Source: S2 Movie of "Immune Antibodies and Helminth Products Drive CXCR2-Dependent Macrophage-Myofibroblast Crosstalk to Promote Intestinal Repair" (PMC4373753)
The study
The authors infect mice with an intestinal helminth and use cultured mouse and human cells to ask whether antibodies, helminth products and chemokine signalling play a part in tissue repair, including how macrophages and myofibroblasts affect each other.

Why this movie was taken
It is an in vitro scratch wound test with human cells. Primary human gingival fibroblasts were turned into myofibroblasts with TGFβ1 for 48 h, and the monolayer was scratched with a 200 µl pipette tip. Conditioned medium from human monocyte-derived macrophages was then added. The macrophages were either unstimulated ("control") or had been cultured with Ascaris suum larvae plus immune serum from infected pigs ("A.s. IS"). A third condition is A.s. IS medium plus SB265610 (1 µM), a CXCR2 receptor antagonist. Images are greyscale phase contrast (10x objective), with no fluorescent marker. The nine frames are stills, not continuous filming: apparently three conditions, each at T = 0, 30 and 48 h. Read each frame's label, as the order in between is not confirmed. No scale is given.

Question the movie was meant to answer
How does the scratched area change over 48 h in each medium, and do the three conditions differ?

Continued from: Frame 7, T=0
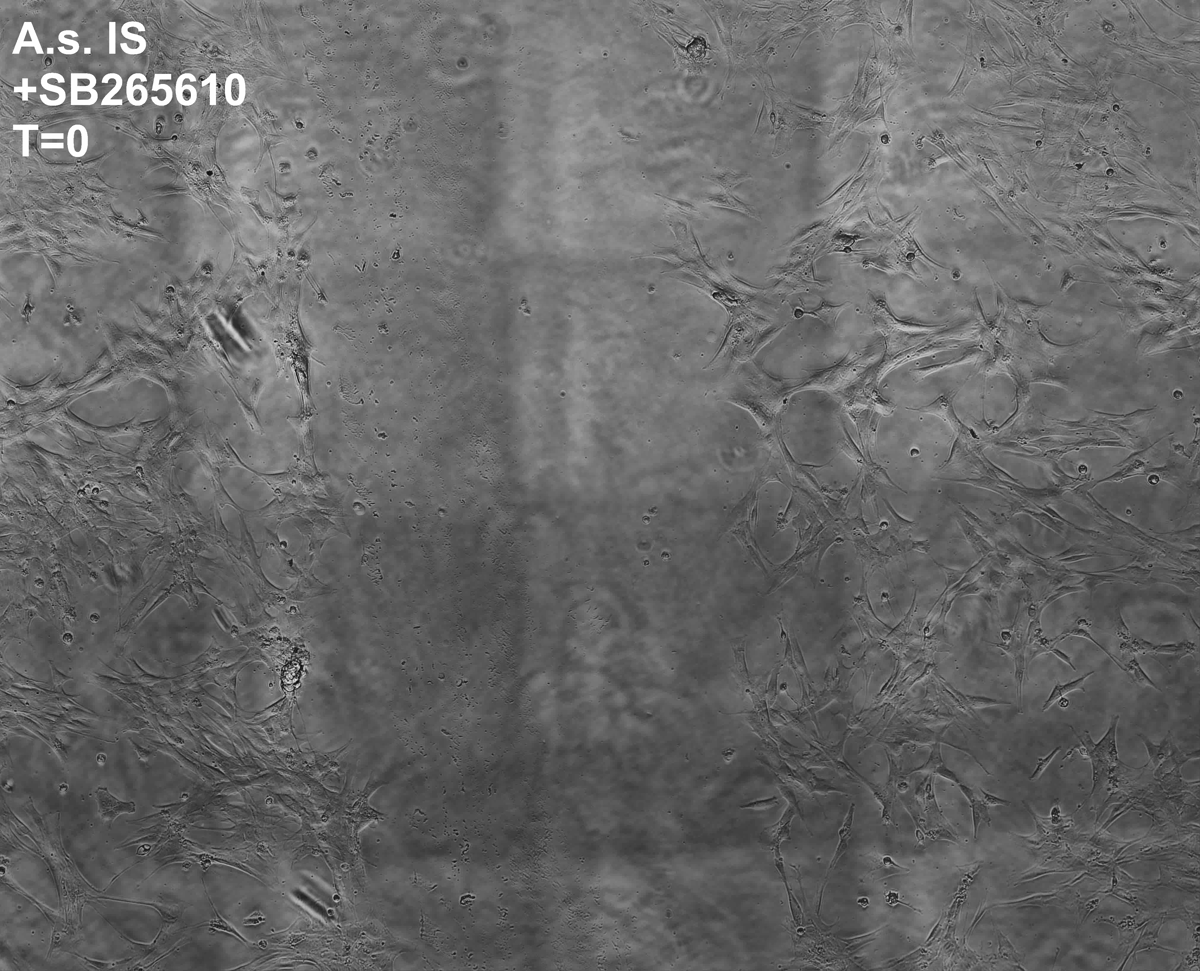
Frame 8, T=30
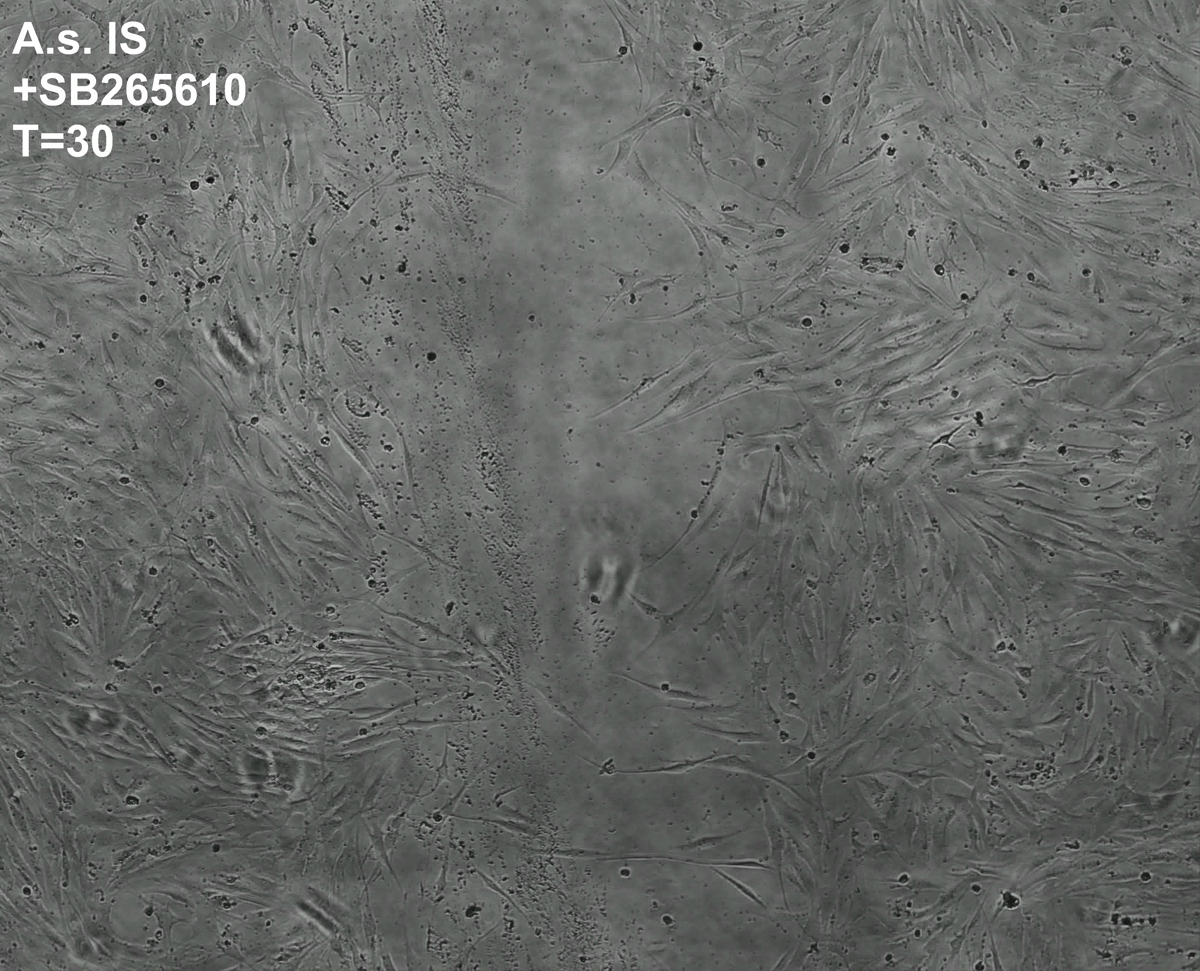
With CXCR2 blocked, the fibroblasts still invade from both flanks by 30 h, but they leave a continuous, sparsely occupied gap through much of the upper half, where uninhibited cells had nearly spanned a wound that started wider. Roughly three-fifths of the upper gap remains between opposing tips. Lower down, long spindle cells from one flank approach those of the other, and one very thin cell already stretches to the debris line, making the first sparse contact. The inhibitor has therefore not immobilised the cells, and any slowing is partial.

The flanks have changed more: the open network has become dense, with aligned streams filling its holes. Division and spreading probably both contribute, which argues against broad toxicity and suggests that this filling needs little CXCR2 signalling. In human dermal fibroblasts, a peptide that raised CXCR2 likewise increased migration without increasing proliferation (PMC11012285). Losing CXCR2 input may mainly weaken the drive of leading cells into empty space, while other macrophage or serum factors sustain the rest. The matching fixed marks make the advance reliable, but single wells and different starting margins limit comparison between media.

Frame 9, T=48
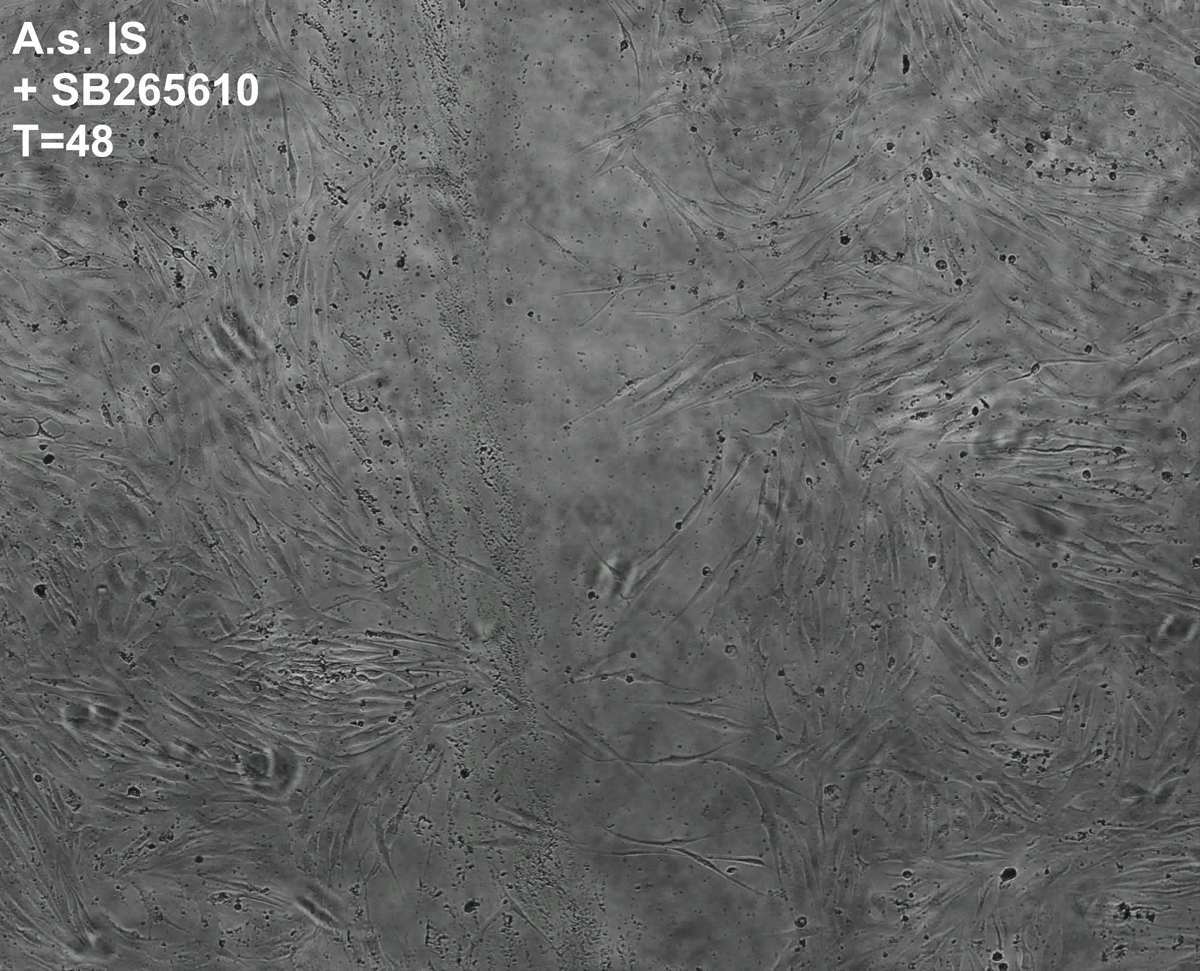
With CXCR2 blocked, the fibroblasts keep invading but do not close the wound by 48 h, whereas uninhibited cells in the same macrophage medium had nearly closed a wider one. In the upper half, where about half of the starting distance between opposing tips remains, thin leaders from one flank have moved or stretched farther inward, and a branched cell's place is now taken by longer, polarised spindles. The opposite flank has hardly advanced there, and an earlier inward process is no longer evident. Lower down, a few slender cells now link the two sides, but another long cell has pulled back to the far edge of the debris line it had crossed, so bridging remains sparse and changeable.

The flanks stay dense and aligned, so the shortfall looks more like weak entry into empty space than a lack of cells. Together the fronts have gained about the same distance as in control medium. This supports CXCR2 signalling as one contributor to the medium's effect, probably by sustaining directed or persistent crawling. Other factors may drive the remaining advance. Single wells, different starting margins and no control-plus-inhibitor condition leave a general drug effect possible.

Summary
TGFβ1-treated human fibroblasts refill a scratch mostly by crawling individually over a rigid dish. Spindle-shaped leaders enter the bare strip, then followers occupy it and align. At T=0 all three wounds were open, but not equally wide: the A.s. IS gap was about three-quarters, and the inhibitor gap about three-fifths, of the control's.

In control medium, cells moved in from both flanks at a slow, similar hourly pace up to 30 h and then to 48 h, leaving the centre open. In medium from macrophages exposed to larvae and immune serum, leaders had almost spanned the gap at 30 h, and overlapping cells nearly closed it by 48 h. With SB265610 added, the flanks filled densely, but a sparse gap persisted through the upper half at 30 and 48 h, with only thin bridges lower down.

The macrophage products probably promote both entry into empty space and crowding behind the front. Mouse macrophages given larvae of another helminth plus immune serum raise transcripts for the CXCR2 ligands CXCL2 and CXCL3 (PMC3828184), a plausible route here too. Entry appears more sensitive to CXCR2 blockade; in endothelial cells, CXCL8 acting through its receptors drives PI3K and Rac1 during migration (PMC4748698). The stills show neither that signalling nor the myofibroblast state directly.

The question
All three wounds narrowed over 48 h, but to different extents. Between opposing leading tips, about two-thirds of the control gap and one-third of the A.s. IS plus SB265610 gap remained (about half in its upper part), while the A.s. IS wound nearly closed. The 30 h and 48 h frames show this, judged against each T=0 frame.

The movie answers the question partly: the differences are clear in these fields, but their cause is not. Because the inhibitor wound started narrowest, its smaller final gap need not mean faster migration than control: its fronts advanced about as far as the control's. The A.s. IS cells crossed a wider starting gap than the inhibitor cells and about twice the distance the control fronts gained, so starting width does not explain their lead. The companion movie with mouse intestinal myofibroblasts likewise shows a more open strip at 48 h with the inhibitor than without it. One human well per condition and no control-plus-inhibitor well leave CXCR2 dependence supported, not proven.

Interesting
1. The flanks became dense and aligned in A.s. IS medium with or without the inhibitor, but not obviously denser in control medium. This could mean growth or survival signals largely independent of CXCR2. Confidence is moderate, because starting density and focus differed. EdU labelling, death markers and mitomycin C, with matched seeding, would separate division from migration.

2. Fine granules accumulated on and between cells in both A.s. IS wells, rising at least tenfold within the scratched strip, with no such rise in control. They could be immune complexes, larval or macrophage fragments, or fibroblast debris. Their presence is fairly certain, their identity is not. Cell-free medium, filtration, and staining for pig IgG and *Ascaris* antigen would help, as would testing whether filtered medium still speeds closure.

3. Sparse cover tended to begin at the debris line, where one flank's front lay in much of the inhibitor well at 48 h and to some extent in A.s. IS medium at 30 h. Scratched plastic or altered matrix might slow crossing, and CXCR2 input might help overcome it. Confidence is low. Live tracking in scratch and barrier-insert gaps would test this.

